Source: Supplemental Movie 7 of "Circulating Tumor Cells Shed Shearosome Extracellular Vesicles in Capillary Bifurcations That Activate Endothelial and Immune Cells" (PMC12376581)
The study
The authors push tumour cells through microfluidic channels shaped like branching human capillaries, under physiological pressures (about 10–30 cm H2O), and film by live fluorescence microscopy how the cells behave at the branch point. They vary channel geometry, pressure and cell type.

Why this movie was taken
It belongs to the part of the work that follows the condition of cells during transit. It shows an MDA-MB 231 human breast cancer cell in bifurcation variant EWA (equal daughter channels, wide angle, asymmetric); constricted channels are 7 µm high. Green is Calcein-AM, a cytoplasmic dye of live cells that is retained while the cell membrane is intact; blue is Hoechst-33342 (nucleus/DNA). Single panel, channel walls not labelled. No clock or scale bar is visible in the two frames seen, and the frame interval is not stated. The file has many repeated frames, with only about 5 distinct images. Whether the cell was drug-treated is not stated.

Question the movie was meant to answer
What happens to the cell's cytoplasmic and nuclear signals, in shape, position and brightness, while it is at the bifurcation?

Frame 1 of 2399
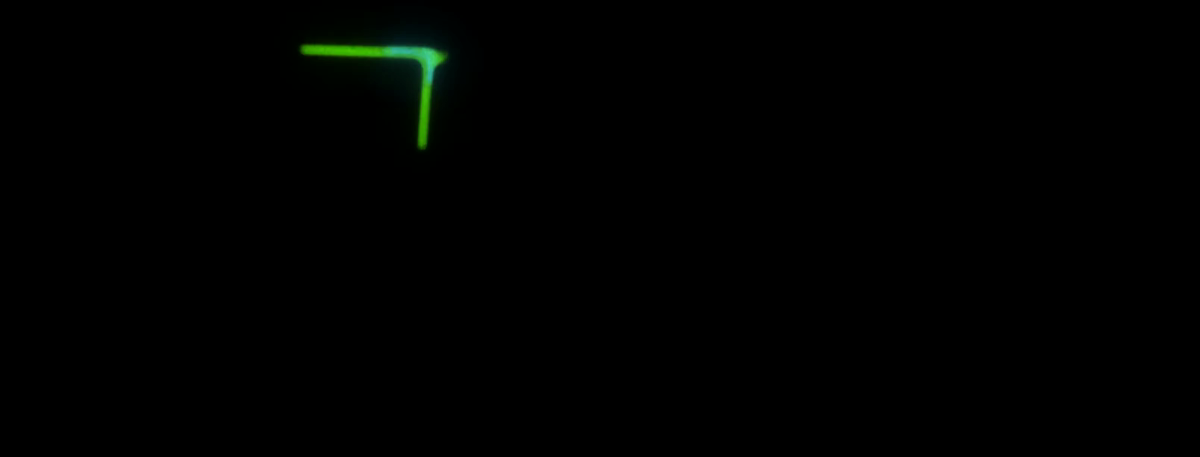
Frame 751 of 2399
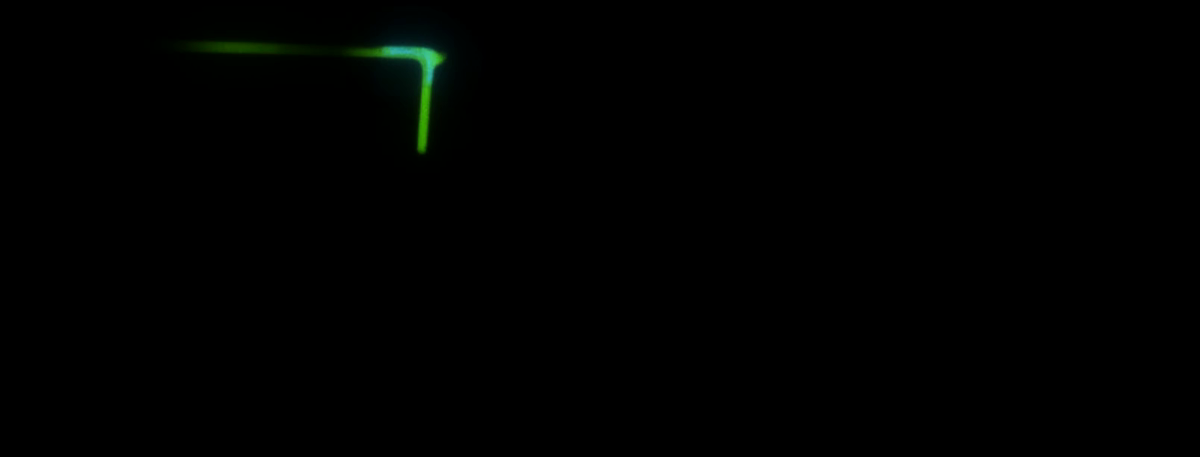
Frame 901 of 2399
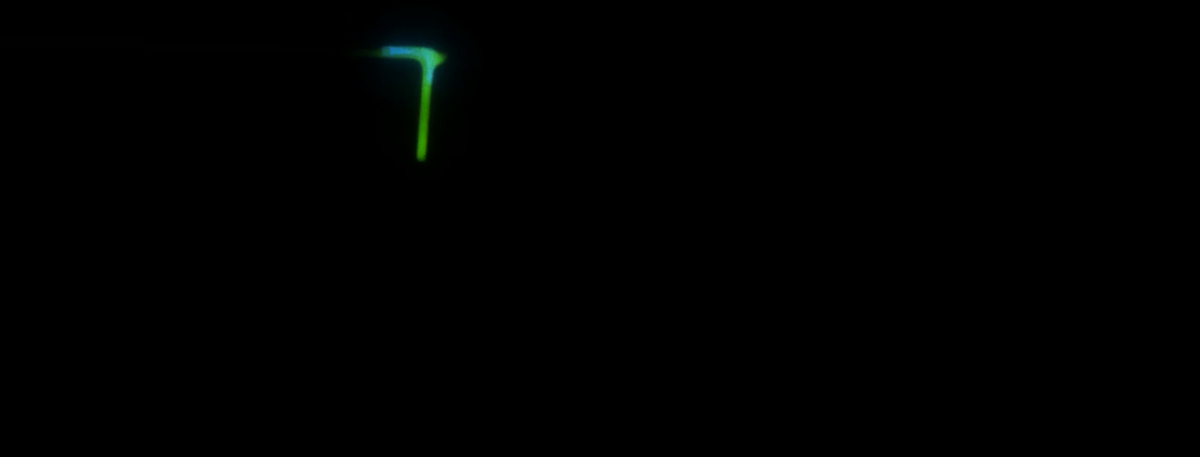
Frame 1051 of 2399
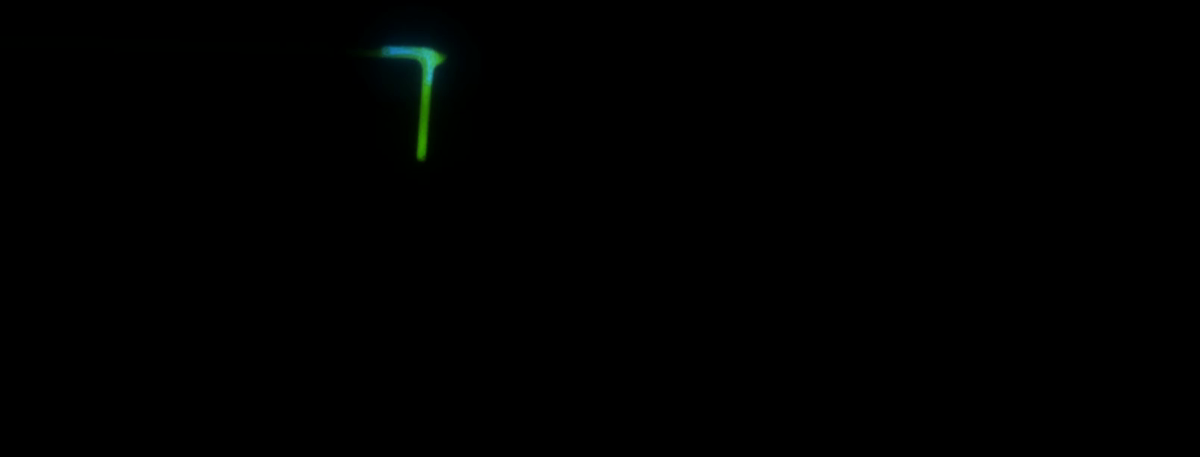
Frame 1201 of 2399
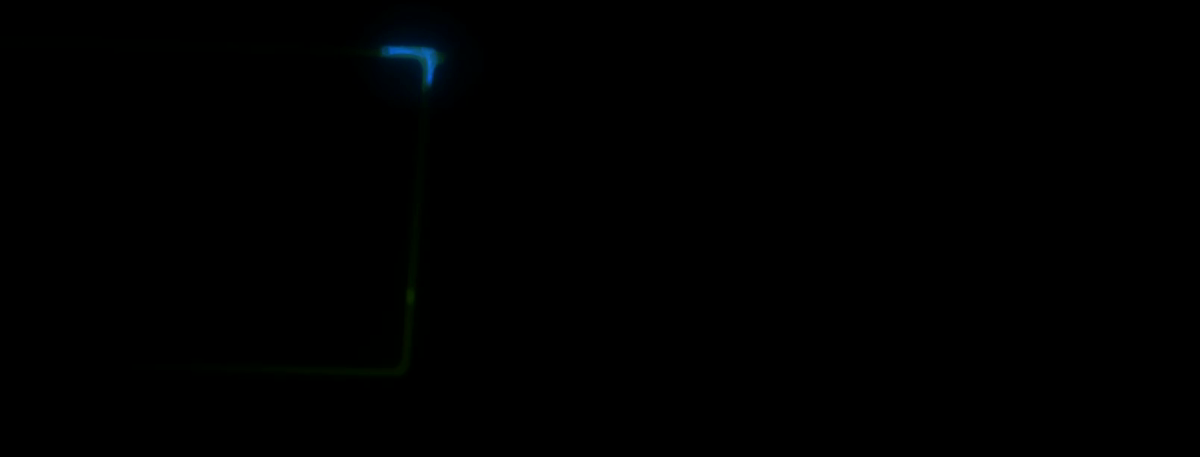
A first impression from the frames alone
The surviving arm advances further after the other arm has broken, while its calcein falls near the nucleus but not at the tip. Seen: between 751 and 901 the short arm's tip moves farther than over all the earlier images. It ends rounded, with calcein dimmer on the nuclear side and undimmed toward the tip. A simple leak toward the first break should relieve pressure and let the arm shorten, and uniform bleaching would not make a gradient. Inference: channel fluid may enter the torn cell, pass the nucleus and push the short arm's cytoplasm forward as a diluted column. This would make the first tear the cause of the second failure. Alternatives are dye seeping back to the break while external pressure moves the arm, or thinning of the arm near the nucleus.

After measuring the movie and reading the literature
Torn cell's remaining arm lengthens while its dye thins
In the one cell filmed bursting at a capillary fork, after one arm tore the other arm moved on by about 8 pixels without getting narrower, its middle lost about a quarter of its dye brightness while its tip kept nearly all, and by the next picture it had emptied too; why is untested.

What could not be tested comes first. This is one cell, one movie and one image-to-image step. There is no dye in the perfusate, no time step, no raw intensity scale and no depth label, so neither fluid entry nor cause of the second failure can be shown. The one available test, dye conservation, came out slightly against pure dilution: green fell 5-7% even on a linear reading.

A breast cancer cell is draped over a right-angled fork with an arm in each daughter channel. The long arm bursts; in the next image the short arm is intact but changed; in the one after it has emptied, leaving a small bright remnant. Frames 901 to 1051 repeat that single changed image.

The observation itself is real. The short arm's tip had crept 4.2 px over all earlier images, then moved 8.0 px in one step, while the nuclear edges and apex stayed put. Mid-arm calcein fell to about 0.75, against about 2% variation between earlier images. Two corrections: the darkest stretch is mid-arm, with 0.85 left beside the nucleus, and the tip lost about 3% when followed as it moved.

The arm's width did not change, so it gained volume unless it thinned only in depth. Pushing in ordinary cytoplasm should have added green; none was added. Seen from the tip, the profile is a dim plateau behind a smooth front, which suggests dye-poor fluid behind older cytoplasm. Against this, the deficit is worth about 11 px of dye-free column, more than the 8 px of new length, so some dye must also have been lost; and the nuclear end is brighter than mid-arm, which a simple stream past the nucleus would not give. Cytosol squeezed from the apex while dye leaks back is nearly as likely, and fits the tip side fairly well. The tear also faces the low-pressure side, so entry would need an upstream breach (inference).

No other opened movie has a lysing cell. Movie 3 sheds and advances steadily without dimming; Movie 2 shows no comparable dimming but its tip reading is too noisy to test a jump; both use another dye. Advance alone therefore looks ordinary here.

The paper reports lysis after shedding and shows this cell, but describes no intermediate step; Fig. S13D could not be opened. The nearest known work pushes fluid through cytoplasm from a micropipette until cells lyse. What remains new is a description of one arm of one cell, with the mechanism open.

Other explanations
1. Cytosol carrying dye is squeezed from the apex and long-arm stub into the short arm while dye leaks back to the tear: about 38%. For: the nuclear zone lost 15%; total green fell; advance of the other arm is ordinary in shedding cells. Fitted over the tip side only, diffusion reached 3.5% RMS, a fair fit. Against: over the whole arm the best diffusion fit was about 8% RMS, and the tip-side solution keeps falling to about 0.52 at the nucleus, where the data plateau and rise. The model is crude and excludes nothing.
2. The arm thins near its middle before pinching: about 15%. For: green is within 5-7% of conserved if linear, and the dip is mid-arm. Against: in-plane width unchanged to about 0.2 px, where a round neck losing 25% of area should narrow by about 1.2 px. Thinning only in depth is untested.
3. Bleaching, focus, drift or encoding: under 5%. Earlier images lost about 0.5-1% each, widths and nuclear edge are steady, and repeats of the image agree (1256 and 1248 mid-arm).
4. Hoechst bleed: not the cause. It was subtracted, and blue was rising.

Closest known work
Nearest, opened: PMC13008352. Pressure through a micropipette drives fluid through cytoplasm with a propagating front, and longer injection gives blebs and lysis. Left as new: a channel-confined arm of a torn tumour cell that lengthens with a mid-arm dye dip before emptying, n = 1, with fluid entry not shown.
Also opened: PMC12376581 (source; same cell, lysis after shedding, no intermediate step described). PMC11042361 (its preprint; same statement). PMC13197843 (clusters in bifurcations; lysis rises with Cyto-D, no within-cell dye sequence in the passages read). PMC11208511 (MDA-MB-231 in straight constrictions; nuclear-envelope rupture, most cells viable). Not opened: PMC7255004 (abstract; convective volume exchange after squeezing).

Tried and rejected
Bleaching, drift, Hoechst bleed and encoder noise were measured and rejected as causes. Dye conservation was tried as a deciding test: linear reading gives a 5-7% loss, gamma 1.8-2.2 gives 19-25%, so it does not support pure dilution and cannot settle the rest. The first advection-diffusion fit (rms about 4%) reproduced neither dip nor tip; the tip-frame diffusion scan discriminates only partly, since tip-side diffusion fits to 3.5%. A precursor in the break image was sought and not found beyond 2-3%. In Movie 2 the nuclear mask failed and tip readings jitter, so only absence of comparable dimming was kept. Searches gave no match.

